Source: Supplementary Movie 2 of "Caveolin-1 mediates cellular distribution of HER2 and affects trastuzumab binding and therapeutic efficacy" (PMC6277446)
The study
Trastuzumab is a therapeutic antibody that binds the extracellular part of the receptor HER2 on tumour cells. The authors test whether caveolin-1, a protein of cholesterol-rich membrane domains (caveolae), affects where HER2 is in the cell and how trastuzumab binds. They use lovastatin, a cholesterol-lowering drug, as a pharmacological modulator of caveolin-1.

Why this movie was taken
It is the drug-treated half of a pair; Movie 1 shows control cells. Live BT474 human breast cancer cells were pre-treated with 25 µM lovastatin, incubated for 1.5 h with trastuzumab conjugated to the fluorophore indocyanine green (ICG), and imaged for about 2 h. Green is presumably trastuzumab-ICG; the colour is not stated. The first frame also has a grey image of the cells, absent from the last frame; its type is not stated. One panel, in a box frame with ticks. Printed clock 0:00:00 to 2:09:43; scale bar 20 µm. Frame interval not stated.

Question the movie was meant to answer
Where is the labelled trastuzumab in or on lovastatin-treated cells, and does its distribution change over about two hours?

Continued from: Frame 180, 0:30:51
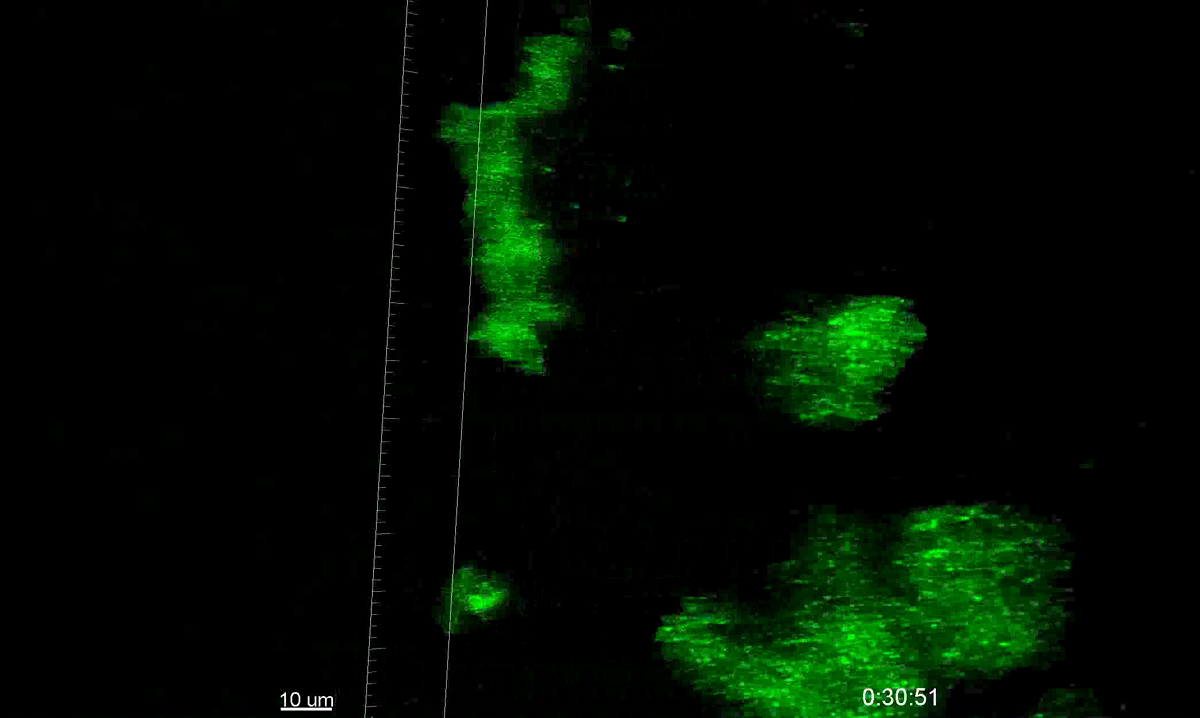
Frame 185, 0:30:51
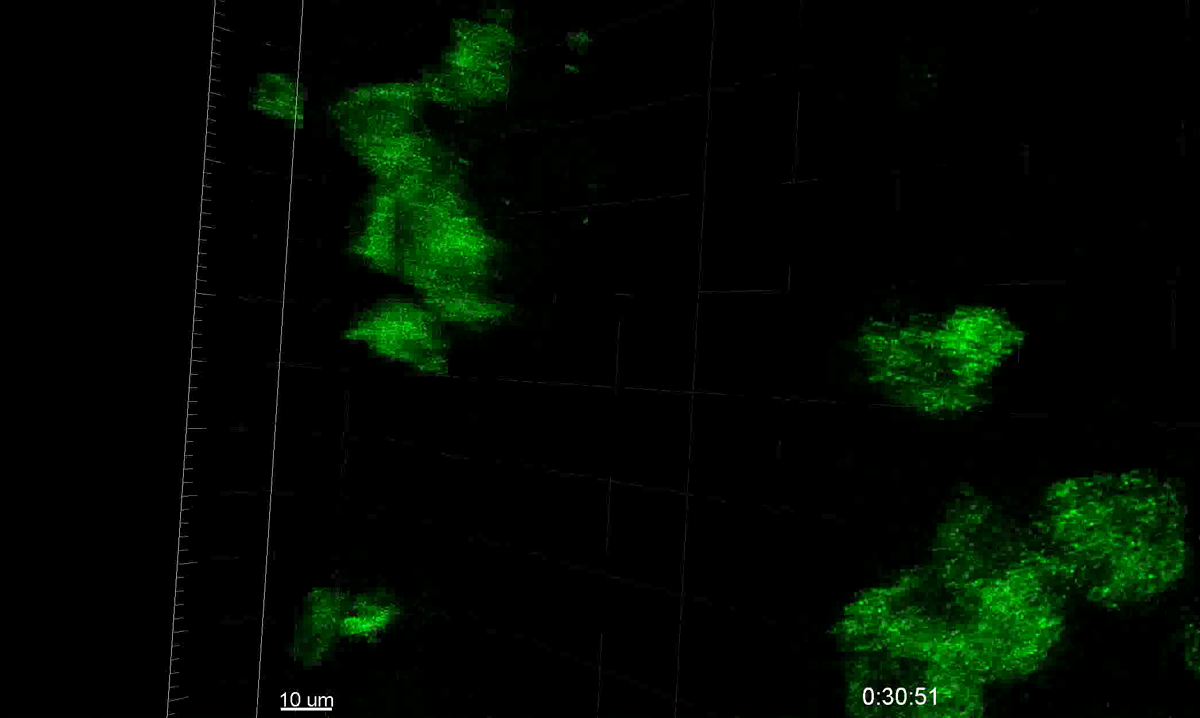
The cells are still held at one moment, 0:30:51, so the lobes that seem to part are neighbouring cells coming out of overlap, not cells losing contact or antibody. The upper island opens into several lobes of differing brightness, and a small labelled body beside it proves to be separate. In the foreground island a rounded, well-loaded cell stands apart from a dim neighbour, which supports real differences in trastuzumab-ICG loading between cells.

The streaks in each cell shorten toward fine points as the view turns off the depth axis. The antibody signal is therefore probably punctate, as HER2 clusters on membrane folds or endosomes would be, although noise in a dim signal could add to the grain. The isolated labelled cell again has one bright lobe beside a dimmer, gapped region, so its antibody is unevenly distributed. A continuous surface shell still cannot be seen.

I described the small body's focus as sitting inside a halo; the fainter part now lies mainly beside it, possibly a second cell or fragment.

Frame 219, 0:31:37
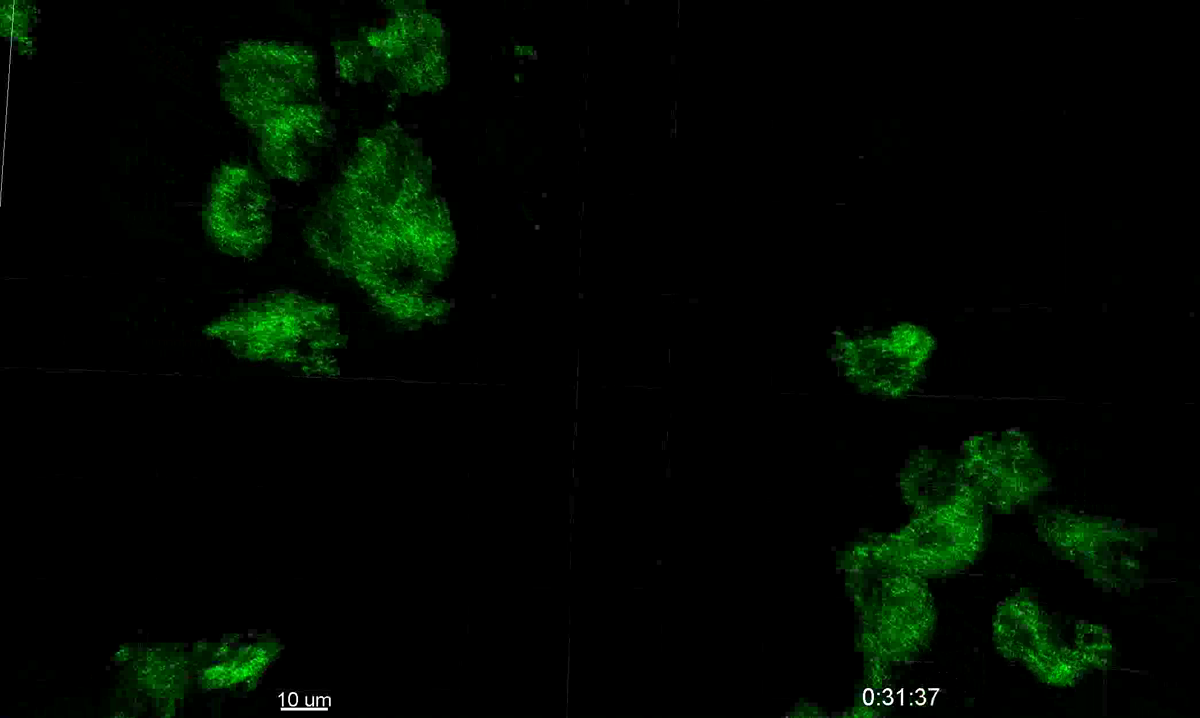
The cells are still shown at the same recorded moment, although the clock has moved on 46 seconds; the gaps that open between them come from the volume turning face-on. The ring-shaped cell, which had overlapped the larger cluster, again shows its dark centre inside a thick, grainy band, and the cluster regains one rounded hollow. Both persist across a range of angles, which supports an antibody-poor interior, probably the nucleus.

The cluster adds a new clue. If most antibody sat on HER2 at the side membranes, touching cells should share bright seams, giving a honeycomb. Instead, grain fills most of the cluster without clear borders. This fits antibody on the upper or lower membranes or in vesicles, or poor antibody access to tight contacts, though summing through depth could also hide seams.

The "small body" with a bright focus now opens into a brighter elongated profile beside a dimmer one, probably two unequally loaded cells, so my vesicle-cluster and fragment readings are less likely.

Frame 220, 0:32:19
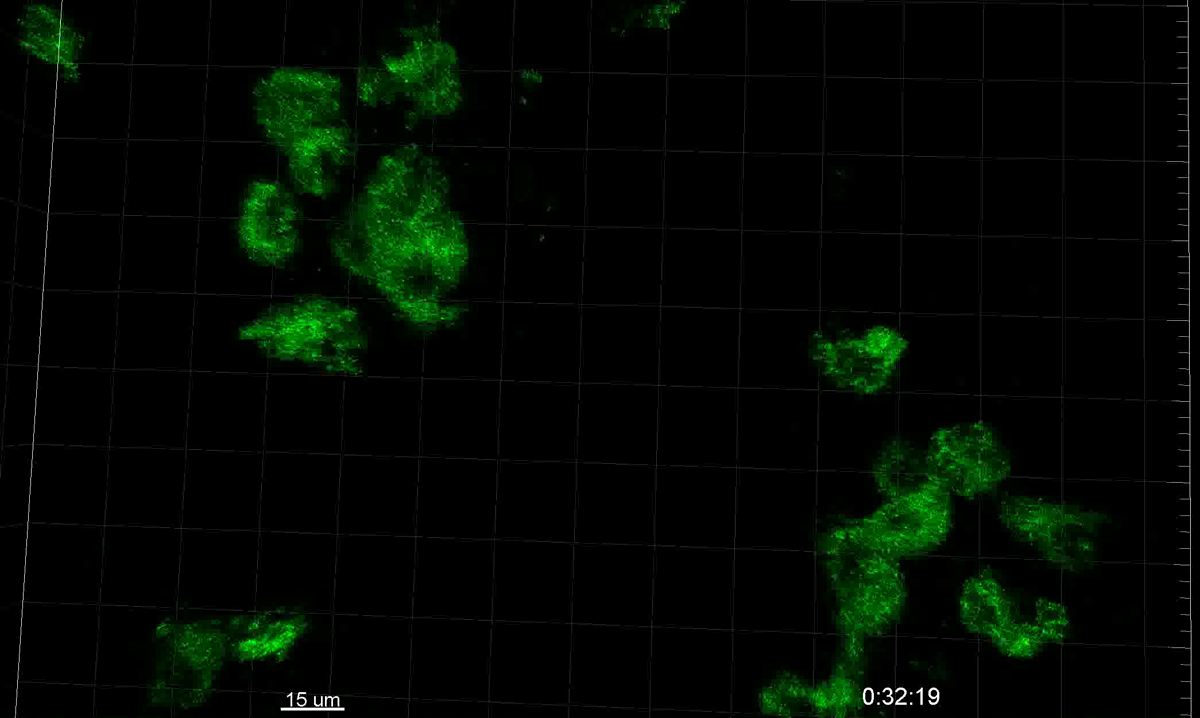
The cells are shown in the same recording as in the previous views, so the slight shrinkage is the view zooming out and says nothing about movement of trastuzumab-ICG. The ring-shaped cell measures roughly 14 by 20 µm against the new scale bar, within the limits of perspective.

Face-on again, antibody-poor centres appear in several cells of the right-hand group. The curved profile has a hollow at each end, so it is probably at least two adjoining cells, and the isolated cell keeps a dim centre beside its bright lobe. An interior that excludes antibody is therefore common here, as expected of nuclei. The surrounding bands remain broad and speckled, which fits membrane clusters or endosomes equally well.

Where the chain's cells meet, some junctions are dim rather than bright. This adds to the case against antibody concentrated at cell contacts, perhaps because it reaches them poorly.

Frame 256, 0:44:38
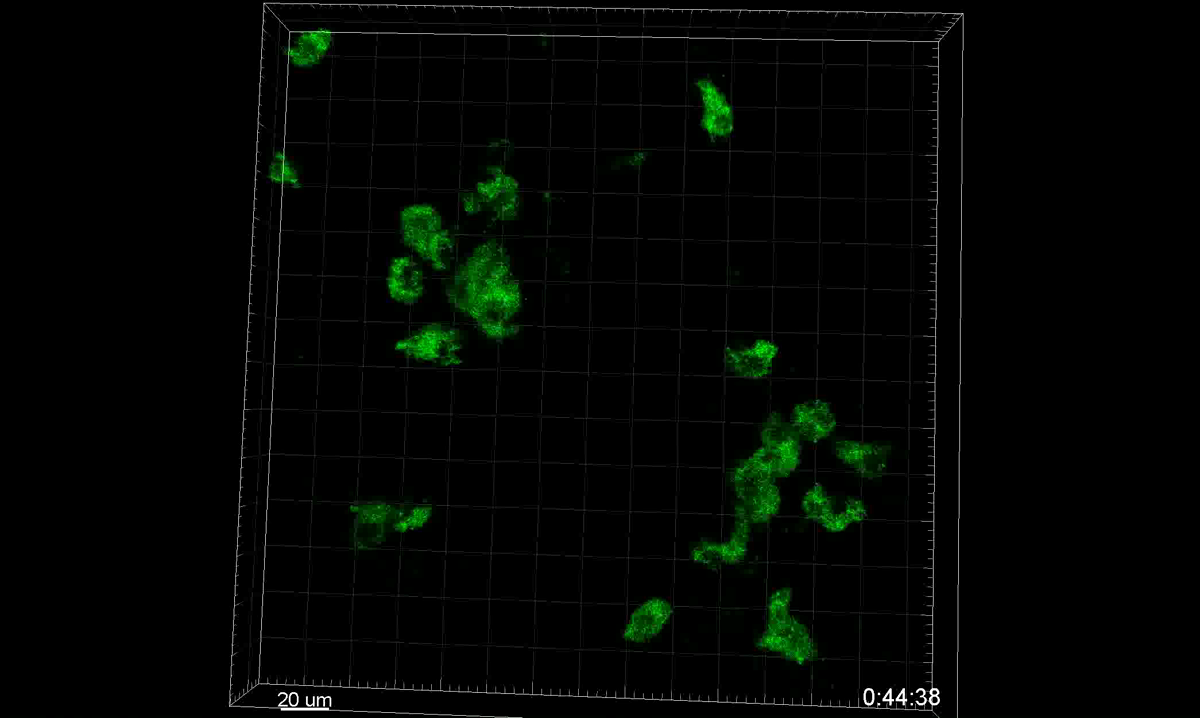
The cells keep their trastuzumab-ICG through another 12 minutes, and the pattern is stable across the whole imaged field, not just in the two groups followed so far. The ring-shaped cell keeps its dark centre and still measures about 15 by 19 µm, the isolated cell keeps its brighter lobe, and the chain and curved profile hold their shapes and neighbours. Local glints change without building into a lasting focus.

Antibody therefore shows no net gathering beside the nucleus, where late endosomes and lysosomes often collect in other cells. This fits HER2 held at the membrane or recycling in balance, but small vesicles are even harder to resolve in this wide view. No obvious signal appears between labelled cells, although released antibody would dilute below detection. Those spaces may also hold poorly loaded cells, so they are not necessarily empty. Lovastatin's contribution still cannot be judged without the control.

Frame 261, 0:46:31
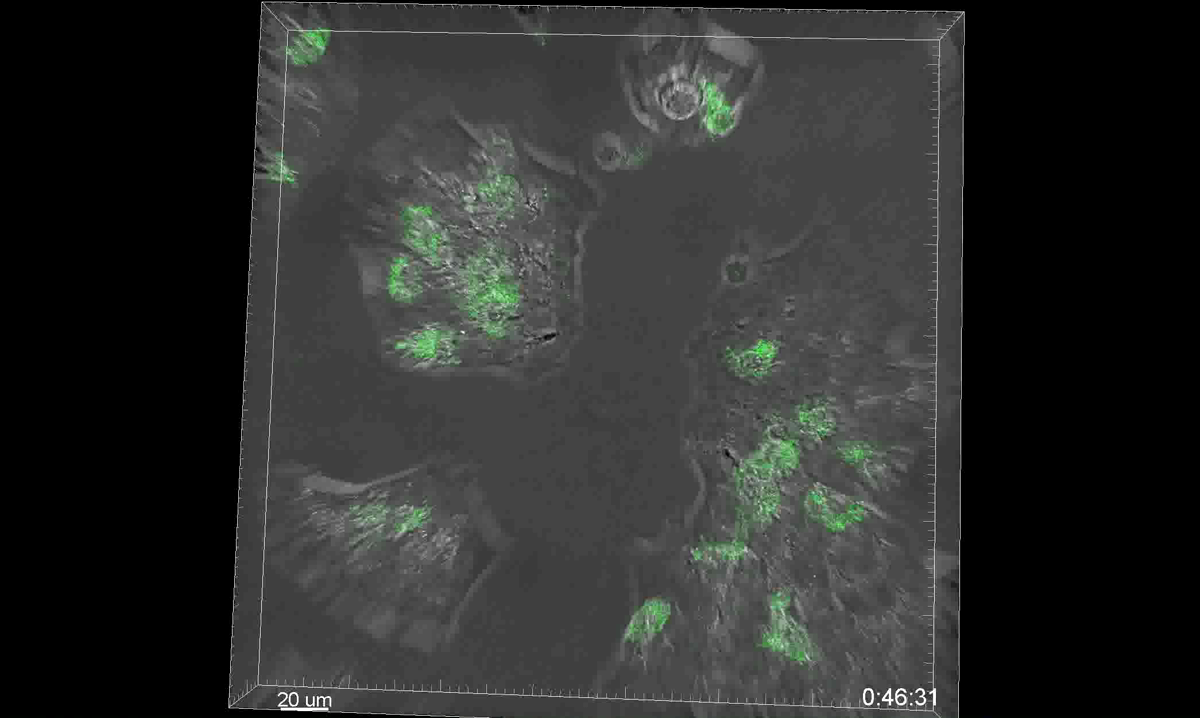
The cells are shown at the same recorded moment as in the last view; the grey cell image has returned and masks dimmer antibody, so the apparently thinner patches are not clearance. The returned image shows that loaded cells are scattered within larger islands. Broad stretches of island between and around them carry little antibody, while the smooth central gap appears free of cells.

BT474 cells generally carry amplified HER2, so such uneven labelling may reflect access, membrane area or cell height as much as receptor number. Thin spread margins would contribute little signal even if HER2 were present.

The rounded cell near the upper edge is almost unlabelled, and the elongated patch lies beside it, supporting my earlier suspicion that the flank signal belongs to an adjoining cell.

The islands also keep broad, spread margins. From other work, statins can round cells by depleting the lipids that anchor Rho proteins; no widespread rounding is visible here.

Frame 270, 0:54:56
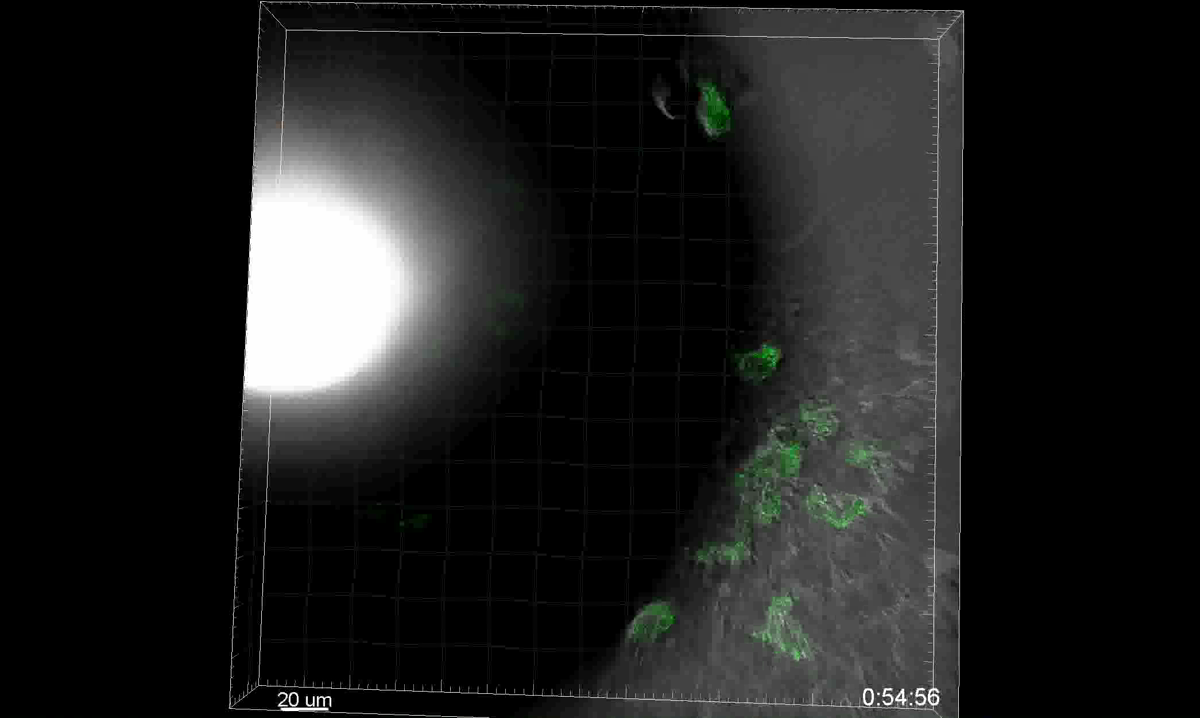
The cells probably did nothing abrupt here: they hold their trastuzumab-ICG pattern through the recording shown until about 0:54, and then the signal from the left-hand islands almost disappears in the next one. Several separate islands lose it together, along with their own outlines, around a saturated disc roughly 80–100 µm across that is cut off by the edge of the field. Synchronised endocytosis, antibody release or detachment would not produce that disc and dark surround, so a bubble, floating debris or an acquisition fault is more likely. On the less affected side, the chain, curved profile and isolated cell keep their places, arguing against a culture-wide response to lovastatin or antibody.

The loss does bear on how to read the signal. In the dark zone the grey overlay no longer masks antibody, so it should show better, as it did when the grey image was removed; instead only faint traces of the left islands remain, so the obstruction dims both images. Yet at the border of the dark zone the crescent-shaped cell beside the rounded cell keeps a clear antibody pattern although its grey outline is nearly gone. The antibody signal is therefore not simply a copy of the grey image, and uneven loading still reports the cells.

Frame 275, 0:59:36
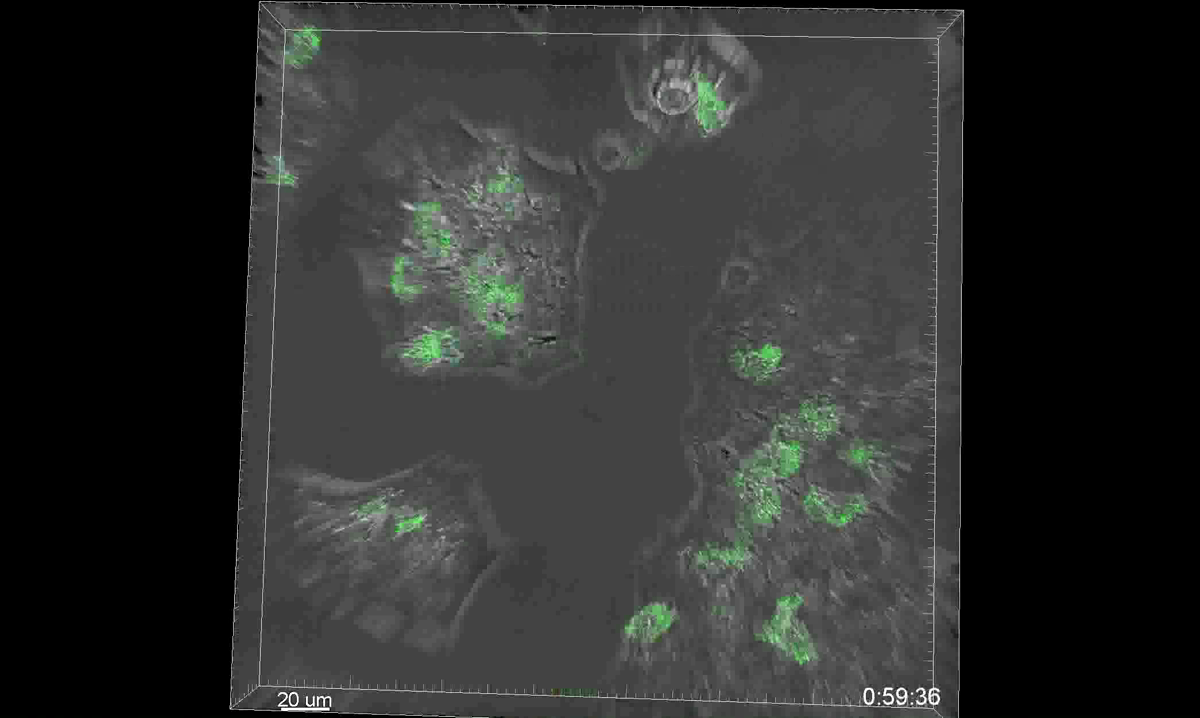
The cells kept their trastuzumab-ICG throughout the blackout, which occupies just one recording: the identical image is displayed until 0:58:40, and in the next recording, about 5.4 minutes after the faulty one, the left-hand islands are back. Loaded cells lie in their former places, including the island-edge cell with its partial band around a dim centre. Detached cells could not re-form those islands, nor lost antibody rebind in the same pattern, so quickly. The faint traces during the blackout lie where patches now reappear, so signal was suppressed, not shed.

Because the disc was caught only once, its lifetime is unknown: a bubble or debris that passed through the light path is as possible as an acquisition fault. Cell outlines and antibody signal recover together, as expected of either.

On the right, dim centres look fuller as the grey image returns, probably through overlay, not antibody entering nuclei. Islands remain spread after nearly an hour, with no visible collective release or internalisation.

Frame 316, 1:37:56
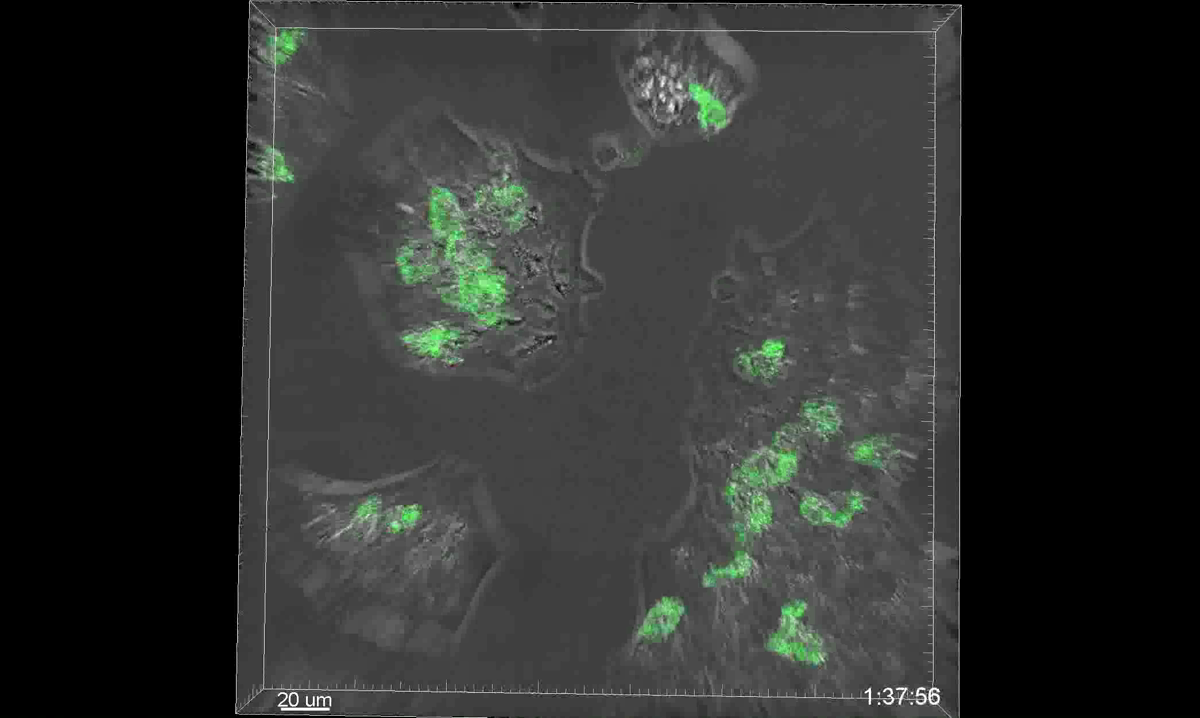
The cells gain trastuzumab-ICG signal while keeping it in largely the same cells: over these 38 minutes the displayed antibody signal in the right-hand group, which the blackout spared most, rises by roughly 40%, with loaded cells across the field brightening together. Further binding of antibody left in the medium, more HER2 at the surface, or brighter ICG could each do this, but a change in focus would also act on all cells at once, so uptake is not proven.

The cells also remodel slowly. The left island pushes a small pointed protrusion from its free edge, a bump by 1:21 that reaches roughly 7 µm by about 1:30. This is probably actin-driven, so lovastatin has not stopped edge movement. The rounded cell keeps its smooth concentric outline until about 1:27 and has broken into coarse bright granules by 1:32. Blebbing, early death or leaving mitosis could each do this. It gains no clear antibody signal, and the adjoining patch stays put, strengthening the view that the patch belongs to a neighbour.

In the left island, labelled profiles close the gaps between them and become more joined, probably because the cells pack closer. No perinuclear gathering is evident.

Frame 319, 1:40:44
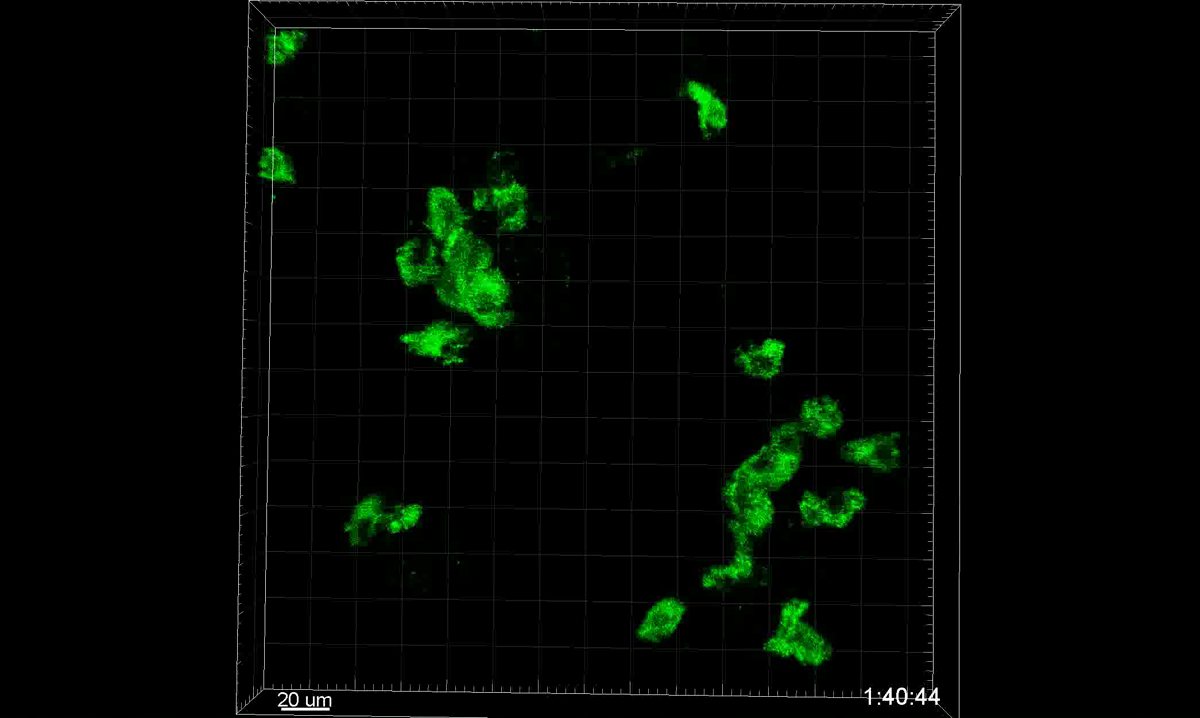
The cells are shown at one recorded moment across these three minutes, so their patches look fuller only because the grey image has been removed, uncovering dimmer antibody. Compared with the last unmasked view at 0:45, however, every loaded cell or cell group is brighter, and the summed trastuzumab-ICG signal is about 1.5 times higher, so the gain seen under the overlay was not a masking effect. About 100 minutes in, antibody still forms broad, speckled bands around dim centres in several cells, including the isolated right-hand cell and the curved profile. That fits a lasting membrane pool, vesicles around nuclei, or exchange between them, with no obvious collapse into one perinuclear cluster.

Large parts of the islands remain nearly dark even unmasked, so uneven loading is not simply a masking effect. The granular rounded cell also shows no detectable antibody while its neighbour carries a well-loaded crescent, so its breakdown did not release or expose a visible antibody pool.

The left island's edge cell, about 15 by 19 µm, is a C open toward the cluster.

